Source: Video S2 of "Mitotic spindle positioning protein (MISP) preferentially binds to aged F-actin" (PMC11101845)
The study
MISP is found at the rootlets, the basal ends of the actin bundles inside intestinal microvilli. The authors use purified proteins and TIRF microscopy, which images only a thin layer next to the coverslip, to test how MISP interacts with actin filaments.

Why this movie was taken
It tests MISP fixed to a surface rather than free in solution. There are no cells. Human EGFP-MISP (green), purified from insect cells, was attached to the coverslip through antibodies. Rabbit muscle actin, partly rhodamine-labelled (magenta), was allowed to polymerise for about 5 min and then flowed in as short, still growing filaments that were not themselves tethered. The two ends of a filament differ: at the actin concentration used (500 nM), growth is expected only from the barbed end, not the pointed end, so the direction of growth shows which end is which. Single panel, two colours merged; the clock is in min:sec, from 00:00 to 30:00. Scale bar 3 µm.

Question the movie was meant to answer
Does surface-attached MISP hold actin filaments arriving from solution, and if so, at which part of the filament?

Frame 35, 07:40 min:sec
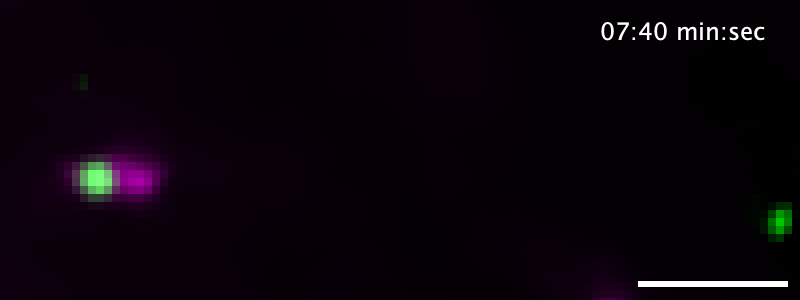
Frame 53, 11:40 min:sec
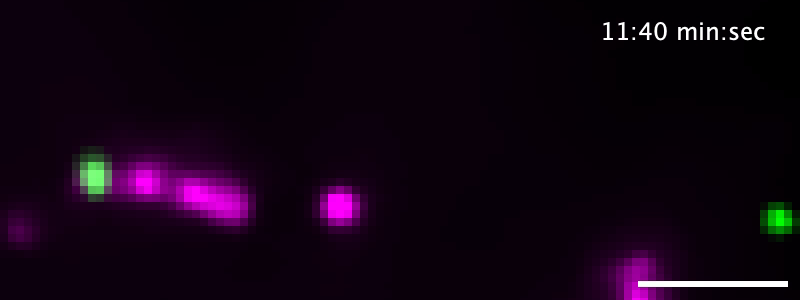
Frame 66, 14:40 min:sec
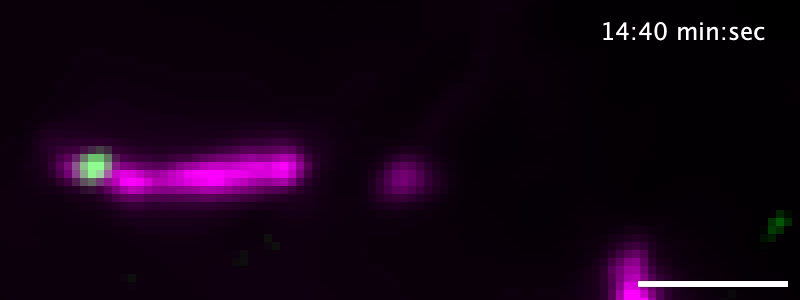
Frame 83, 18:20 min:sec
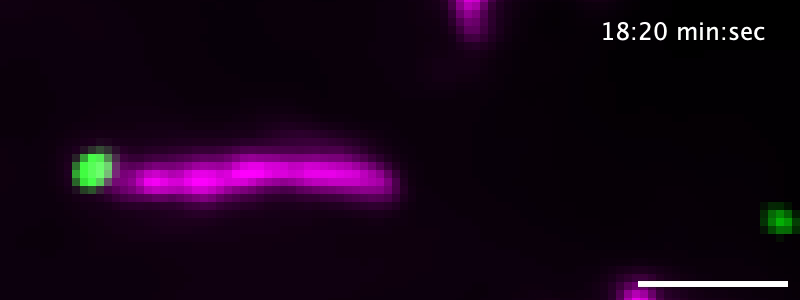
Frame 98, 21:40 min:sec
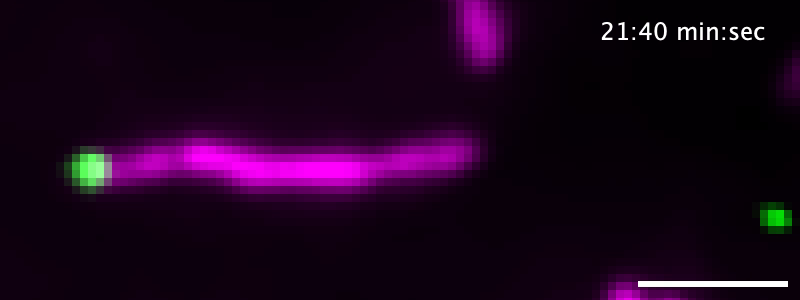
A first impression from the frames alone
Held filament appears to slide back and then forward through the MISP anchor, then stop sliding. Seen, with measurements from the notes: a short tail appears behind MISP around 12:20 while the nearest bright patch moves inward by about 0.3 µm. The tail is gone by 17:40 as the patch moves outward by about 0.5 µm. Afterwards the patch stays 1.2-1.3 µm from MISP to the end and the tail does not return. Inference: MISP may first grip the filament side loosely enough for lengthwise diffusion, and the hold becomes more stable once the pointed end reaches the site. End preference could then arise by one-dimensional sliding followed by trapping rather than by direct end recognition. It is one sequence only, the shifts are near the resolution limit, and the filament could simply have run out of tail.

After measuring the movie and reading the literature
Held actin filament slides through its MISP anchor
One actin filament (1 of 1 seen) held by a surface spot of the protein MISP slid about 0.3 micrometres backwards and then about 0.5 micrometres forwards without letting go, and then stayed put with its slow-growing end near the spot, but other surface contacts had appeared by then, so why it stopped cannot be told.

What could not be tested comes first: whether sliding stops because the pointed end reaches MISP. That needs many events, and only one fixed-MISP movie is supplied.

The sliding itself is real in this filament (1 of 1). After removing repeated frames, I straightened the filament and measured its rear edge, first bright patch and next dark gap from the MISP centre. By frames 59-73 all three had moved inward by about 0.25-0.3 µm; by frames 80-92 all had moved outward by about 0.4-0.55 µm, with little net shift afterwards. Within the slide alone, edge and patch, and edge and gap, moved together (r=0.86 and 0.85, n=23). The excursion also appears in fixed camera coordinates and with an edge measure less sensitive to brightness. A separate fragment or growth at the pointed end would not move the interior landmarks.

Several measurements limit this. The shift is 2-3 pixels on a saturated display. A short overhang was already present in frames 36-53, where edge and patch hardly correlate (r=0.27). MISP itself stepped 0.18 µm sideways at frames 59-62, so the anchor is not perfectly rigid.

The mechanism is inferred: a side grip that can shift, perhaps by stepwise re-binding of several MISP molecules. In Video S1 the one side-bound punctum that could be tracked crept 0.22 µm while actin landmarks showed no consistent shift, though molecular exchange could explain that, and the paper's free-MISP kymographs look static.

Trapping at the pointed end is not shown. The inward slide was under way while the filament still swung freely about MISP (frames 56-60), but from frame 62 its sideways motion had a quiet point about 1 µm away, later near 2.5 and then 3.75 µm (3-5 frames per fine window). Surface contacts thus preceded the outward slide and the stop. In favour of a hold, the end stayed at MISP in frames 92-98 while the middle still swung. The first slide went away from the pointed end. End trapping, running out of tail and extra contacts cannot be separated here.

The paper does not discuss sliding in the passages read, yet its Fig. 3C kymograph contains the faint tail and shifted patches. Movement of non-motor binders along actin is known for anillin and lamellipodin. What is left as new is one small excursion of a filament held by MISP. The useful test is kymographs of the authors' 134 anchoring events, asking how often captured filaments slide and whether motion ends at pointed ends.

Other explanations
1. Extra surface contacts drove or stopped the outward slide, about 50% for the stop. For: quiet points from frame 62. Against: the outward slide happened after the first quiet point appeared; in frames 92-98 the middle still swung (SD up to 0.19 µm) yet the end stayed at MISP.

2. The filament ran out of tail, about 20%. For: the outward slide ends with the end at MISP. Against: plain slip should then release it, and it was kept 12 min; but the other contacts could also keep it in place.

3. A separate short actin piece behind MISP, under 5%. Against: patch, gap and tip moved with the tail.

4. Pointed-end growth then shortening, under 3%. Against: interior landmarks moved.

5. Drift, bleaching, saturation or repeated frames, under 5%. Against: second spot and MISP x stable, brightness-insensitive edge agrees, repeats removed.

6. The anchor itself moved, about 10% as a contributor. For: 0.18 µm step. Against: sideways and permanent, whereas the actin shift is lengthwise and reversed.

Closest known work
Nearest: PMC8319318 (opened in passages). Anillin, a non-motor crosslinker, diffuses along actin at 0.0088 µm²/s and lets mobile filaments move diffusively along fixed ones. Same: a diffusible link to actin. Differs: bundled stabilised filaments, no single fixed punctum. Left as new: one lengthwise excursion of a filament held by MISP.

PMC4543927 (opened in passages): lamellipodin oligomers diffuse along filament sides, and it cites the same for VASP. Differs: free oligomers.

PMC12402178 (opened in passages): anillin moves actin along microtubules; a general parallel.

PMC11101845 (source, opened): same filament and kymograph, sliding not discussed.

PMC4375888 (abstract only, not opened): side-binding proteins alter end kinetics, not sliding.

The searches made found no report of MISP moving along actin.

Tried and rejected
Automatic register of the whole profile jumped between neighbouring patches; replaced by separate edge, patch and gap measurements, though some frames still match poorly. Mean-squared displacement was dominated by localisation noise after frame 80, so no diffusion constant is claimed. The pooled r=0.91 mixes quiet and sliding periods; the within-slide values of a check are used instead. An earlier statement that the filament lost its free swing at frame 59 was refined: finer windows put it at about frame 62, and swing was already small in frames 45-50. The S1 creep was first given as about 0.3 µm and is 0.22 µm by quarters; molecular exchange is not excluded. S3 and S4 cannot test this.

